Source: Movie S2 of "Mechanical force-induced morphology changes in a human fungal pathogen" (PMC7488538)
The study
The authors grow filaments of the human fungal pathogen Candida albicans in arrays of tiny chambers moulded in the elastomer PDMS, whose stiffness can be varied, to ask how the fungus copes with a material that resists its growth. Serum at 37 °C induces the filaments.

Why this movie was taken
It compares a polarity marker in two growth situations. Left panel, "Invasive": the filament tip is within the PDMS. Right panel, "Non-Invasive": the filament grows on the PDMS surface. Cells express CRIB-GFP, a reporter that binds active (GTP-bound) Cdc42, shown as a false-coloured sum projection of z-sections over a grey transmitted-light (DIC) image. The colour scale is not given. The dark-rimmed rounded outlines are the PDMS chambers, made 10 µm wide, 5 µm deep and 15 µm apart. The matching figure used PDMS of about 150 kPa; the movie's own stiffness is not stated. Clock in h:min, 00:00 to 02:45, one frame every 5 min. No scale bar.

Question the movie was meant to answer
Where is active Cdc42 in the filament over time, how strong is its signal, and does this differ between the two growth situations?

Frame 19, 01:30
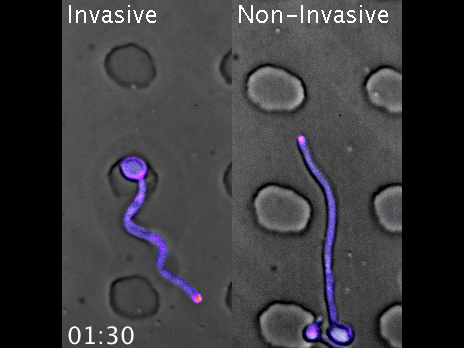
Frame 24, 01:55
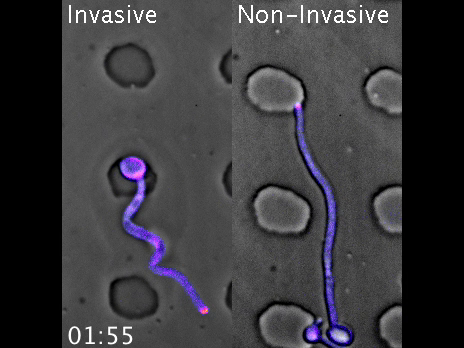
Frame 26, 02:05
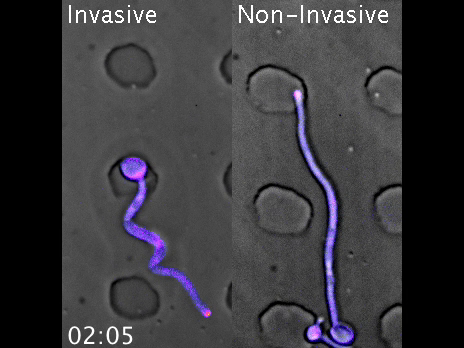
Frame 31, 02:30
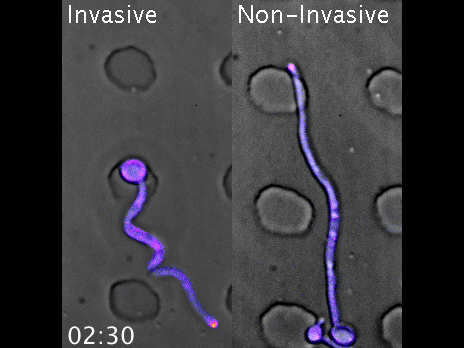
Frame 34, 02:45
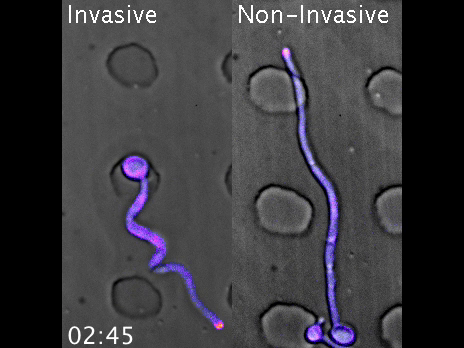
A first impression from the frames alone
Older shaft behind the crease is clearly wider than the younger front segment and may have widened after it was built. Seen: around 00:20-01:05 the invasive tube is fairly even in width. By 02:10-02:45 the part between the first bend and the crease is visibly thicker and brighter than the part leading to the tip, with an abrupt step at the crease. The notes mention only a thinner front. Established: width is normally set at the apex, where Cdc42 directs wall delivery, and the cap stays compact here. Inference: the mature tube may be shortened and fattened by axial compression far from the growth site. That would be a mechanical change of shape without lost polarity. Alternatively, the apex built a narrower tube under load, or the front lies at another depth.

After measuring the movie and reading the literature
Old filament shaft fattens inside the elastomer
In the one silicone-invading fungal filament shown here, the part built earlier gets about a fifth wider far behind the growing tip, an effect the source paper already measures in several cells and attributes to mechanical forces.

A Candida hypha normally fixes its width at the tip. The first reader saw that the older shaft of the invasive filament, between first bend and crease, ends thicker than the segment in front, and suspected it had fattened after being built.

What counts against a strong reading comes first. The surface filament, which should stay even, also reads 22-28% wider late in three of five stretches. Part of this is a step when focus changes at frames 25-26, and its dark rims move less and noisily, but it is not all explained. So this movie, with one filament per condition, does not by itself show that widening belongs to invasive growth.

In the one invasive filament the widening is clear. The bends keep their places along it, so they mark the same shaft through time. Width there goes from about 9 to 11 px by two measures, with frames of equal brightness still differing. The neck shows no trend. The cap of active Cdc42 stays at the tip, about 15-23 µm away. In Movie S1 one membrane-labelled filament in softer PDMS widens modestly and unevenly.

Two points qualify the wording. The step at the crease is not all late fattening: the front also looks narrower than the older shaft was when young, though it is dimmer and its depth unknown. And "shortened and fattened" is only half borne out: bend-to-crease length falls 5-10% after the crease has formed, where constant-volume squashing needs about 33%. A gain in volume is inference from a flat projection. Cause, roundness, turgor and wall stiffness are untested here.

The source paper already contains the finding. Its abstract states that increased diameter arises far from the growth site through mechanical compression. Fig. 12 plots diameter rising and levelling off with distance from the tip in 5-10 cells, invasive but not surface, with proximal cells wider than tips. Figs. 9 and 10 show short, wide compartments inside PDMS and normal width outside. The Discussion weighs wall softening, turgor and deformation, favouring the last two. The searches found subapical swelling in macrophages (PMC11482207) but nothing closer than the source.

Verdict: real in the invasive filament, already reported and plotted by the authors; the only addition, one segment's length followed over time, is too uncertain to stand alone.

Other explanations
1. Constant-volume axial compression alone (the reader's "shortened and fattened"): would need about 33% shortening; 5-10% is seen, 14-17% at most if the forming crease is trusted. About 7%.
2. Front simply built narrower: true in part, roughly half of the step, but cannot explain change at fixed points in the shaft. As sole cause 5%.
3. Brightness, saturation or display: against it, brightness-matched frames and the stable neck. 5%.
4. Focus or depth: not dismissed. The surface filament's apparent widening is partly a focus-linked step, and the invasive shaft's DIC contrast flips around frames 21-28. Summed z-sections and the stable neck limit it. 10-15%.
5. General maturation of older hyphal wall, regardless of PDMS: suggested by the surface filament here, opposed by the paper's surface cells (Fig. 12b). About 10%.
6. Softer wall along the shaft: the paper finds delocalised active Rho1 and cannot rule it out; contributory, about 30%.

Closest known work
PMC7488538 (source; opened) is the nearest: same effect, same reporter cells, same interpretation, 5-10 cells with surface controls. What is left as new is only the length of one bend-to-crease segment followed as it widens.
PMC11482207 (opened, passages): C. albicans apical and sub-apical compartments swell inside macrophage phagosomes; bulbous, different setting.
PMC8092280 and PMC12345142 (search abstracts only): hyphae in narrow channels or microspaces; adaptation to narrow passages, not subapical fattening.

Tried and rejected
Colour-saturation width gave the same invasive trend but is unreliable on the surface, where the DIC image whitens the colour; replaced by blue half-maximum and steepest-edge width. My first view that the surface widening was largely a focus artefact did not survive a check: three of five stretches stay wider and two of these rise further after the focus step. DIC rims inside PDMS were too asymmetric for an independent invasive width.

